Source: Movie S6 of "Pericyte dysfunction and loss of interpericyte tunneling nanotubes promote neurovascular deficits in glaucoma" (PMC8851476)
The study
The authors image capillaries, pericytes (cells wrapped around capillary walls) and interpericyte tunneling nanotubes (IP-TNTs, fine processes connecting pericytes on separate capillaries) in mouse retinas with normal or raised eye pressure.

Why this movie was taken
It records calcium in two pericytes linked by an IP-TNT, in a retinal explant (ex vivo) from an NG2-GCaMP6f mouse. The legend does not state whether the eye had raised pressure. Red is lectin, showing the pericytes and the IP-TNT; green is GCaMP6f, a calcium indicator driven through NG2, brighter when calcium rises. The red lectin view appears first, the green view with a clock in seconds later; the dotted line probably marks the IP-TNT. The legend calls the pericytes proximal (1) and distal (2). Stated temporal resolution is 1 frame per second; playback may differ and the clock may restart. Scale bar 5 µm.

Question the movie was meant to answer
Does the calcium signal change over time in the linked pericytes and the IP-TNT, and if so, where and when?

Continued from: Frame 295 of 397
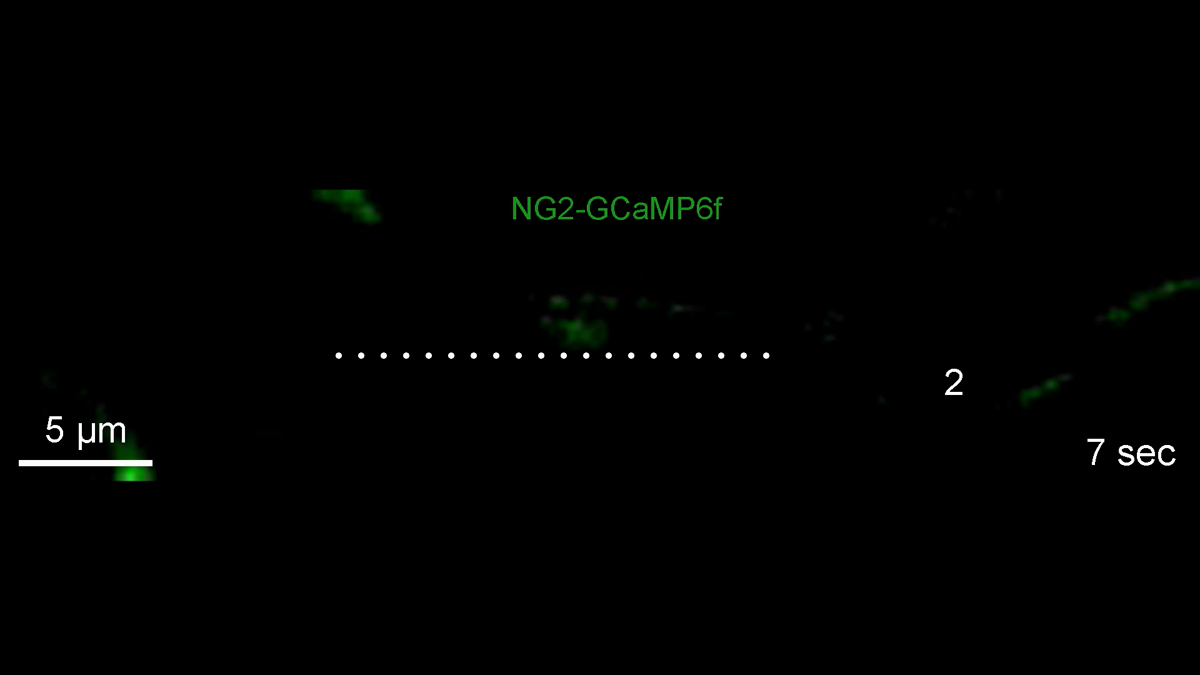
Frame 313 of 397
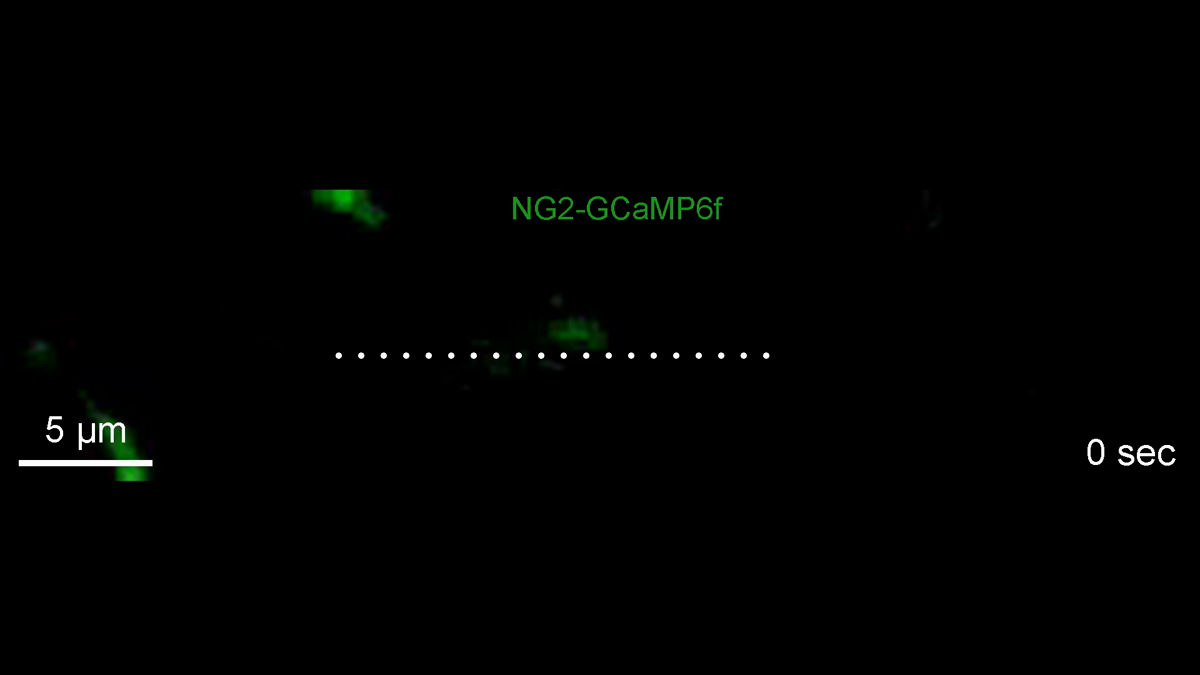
The linked pair is winding down its one recorded episode, and the clock's jump from 8 s to 0 s is a third playback, so the distal pericyte's sudden darkness is a splice, not its final recovery. From 7 to 8 s its two stretches shrink to faint remnants, which fits pumps clearing calcium, but the clip stops before either stretch is fully dark. The IP-TNT is also unfinished: a short row of mid-bridge beads is still lit at 8 s at about a quarter of its 4 s level, long after the proximal cell has gone quiet. Slow clearance or continued local release in this thin process could explain that. At 0 s a single faint speck sits at the same mid-bridge spot, so this may be a place where calcium is often slightly raised.

The patch beside the bridge's proximal third is clearly dimmer at 8 s than at 0 s, as is the far-wall streak, so slow focus drift or bleaching could contribute to the late fading. Neither would easily explain the rise in the distal cell.

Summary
Pericytes on two separate capillaries are joined by an IP-TNT, a lectin-coated process about 18 µm long. In earlier work on mouse retina, such bridges carried calcium signals between pericytes on separate capillaries and gave them opposite diameter changes (PMC13250102). Here GCaMP6f records one calcium episode of about 8 s, played three times, so the repeats are not new firings.

At 0 s both labelled pericytes are dark and the bridge shows only one faint mid-bridge speck. At about 1 s calcium rises in the proximal pericyte at the bridge's base, together with a streak on the far wall of the same capillary. By 3 s the distal part of the bridge and its flared end are lit, and by 4 s the signal reaches back to mid-bridge. The flare peaks at 5 s. The distal pericyte shows a faint spot at 4 s, rises clearly at 5 s and peaks at 6 s, as the proximal cell goes dark. Activity then shifts about 5 µm along the distal capillary at 7 s and has nearly faded by 8 s. Store release and pump clearance probably shape these transients; in brain pericytes, transients of 1–3 s depend on store release (PMC10164186). Lectin was shown only as a still image, so any change in capillary diameter is unknown.

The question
Yes, calcium changes in both pericytes and in the IP-TNT, in the order proximal cell (1 s), distal part of the bridge (3 s), distal cell (faint at 4 s, clear by 5 s). The sequence is visible between frames 130 and 209, and the replay to frame 295 refines its timing; frames 256 (3 s) and 313 (0 s) contrast active and resting states.

The movie answers when and where clearly, but only partly shows transmission. The bridge's proximal third shows at most a few barely detectable specks at 5 s. One-second sampling could miss a fast wave, and the display is cut to black over about nine-tenths of the field, so weak signals could be hidden. In the study's Movie S7, sampled five times faster with the background left visible, the proximal soma and adjoining bridge brighten first and the far end later, so an outward wave can be seen in a pair like this. One episode, without blocking or cutting the bridge, cannot exclude separate firing or a shared trigger. Eye pressure is not stated, so no effect of glaucoma can be read. The two views are also offset by about 2 µm, which limits how finely signals can be placed on lectin.

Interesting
First, calcium in the bridge appears near the distal contact, spreads back to mid-bridge and lingers there as beads until 8 s. The far end may have its own calcium stores or channels; IP-TNT end-feet are reported to be rich in mitochondria and gap junctions (PMC13250102). I am moderately sure of the pattern but unsure of the cause, since focus or uneven indicator could contribute. Faster volumetric imaging with a calcium-insensitive reference dye, plus store depletion, would test this.

Second, the proximal and distal cells overlap only weakly, around 4–5 s, when one proximal arm keeps about a quarter of its peak. Their capillaries might therefore constrict in turn rather than together. The timing is fairly secure for this episode; the effect on vessels is a guess. Simultaneous calcium and diameter imaging over many events would test it.

Third, the streak on the proximal capillary's far wall starts at about a third of its peak, triples by 2 s in step with the proximal pericyte, then declines more slowly. It is probably a process of that cell or of a coupled neighbour. I am fairly sure of the rise, less so of the slow decline, because drift or bleaching may contribute. Single-cell labelling and a longer baseline would help.

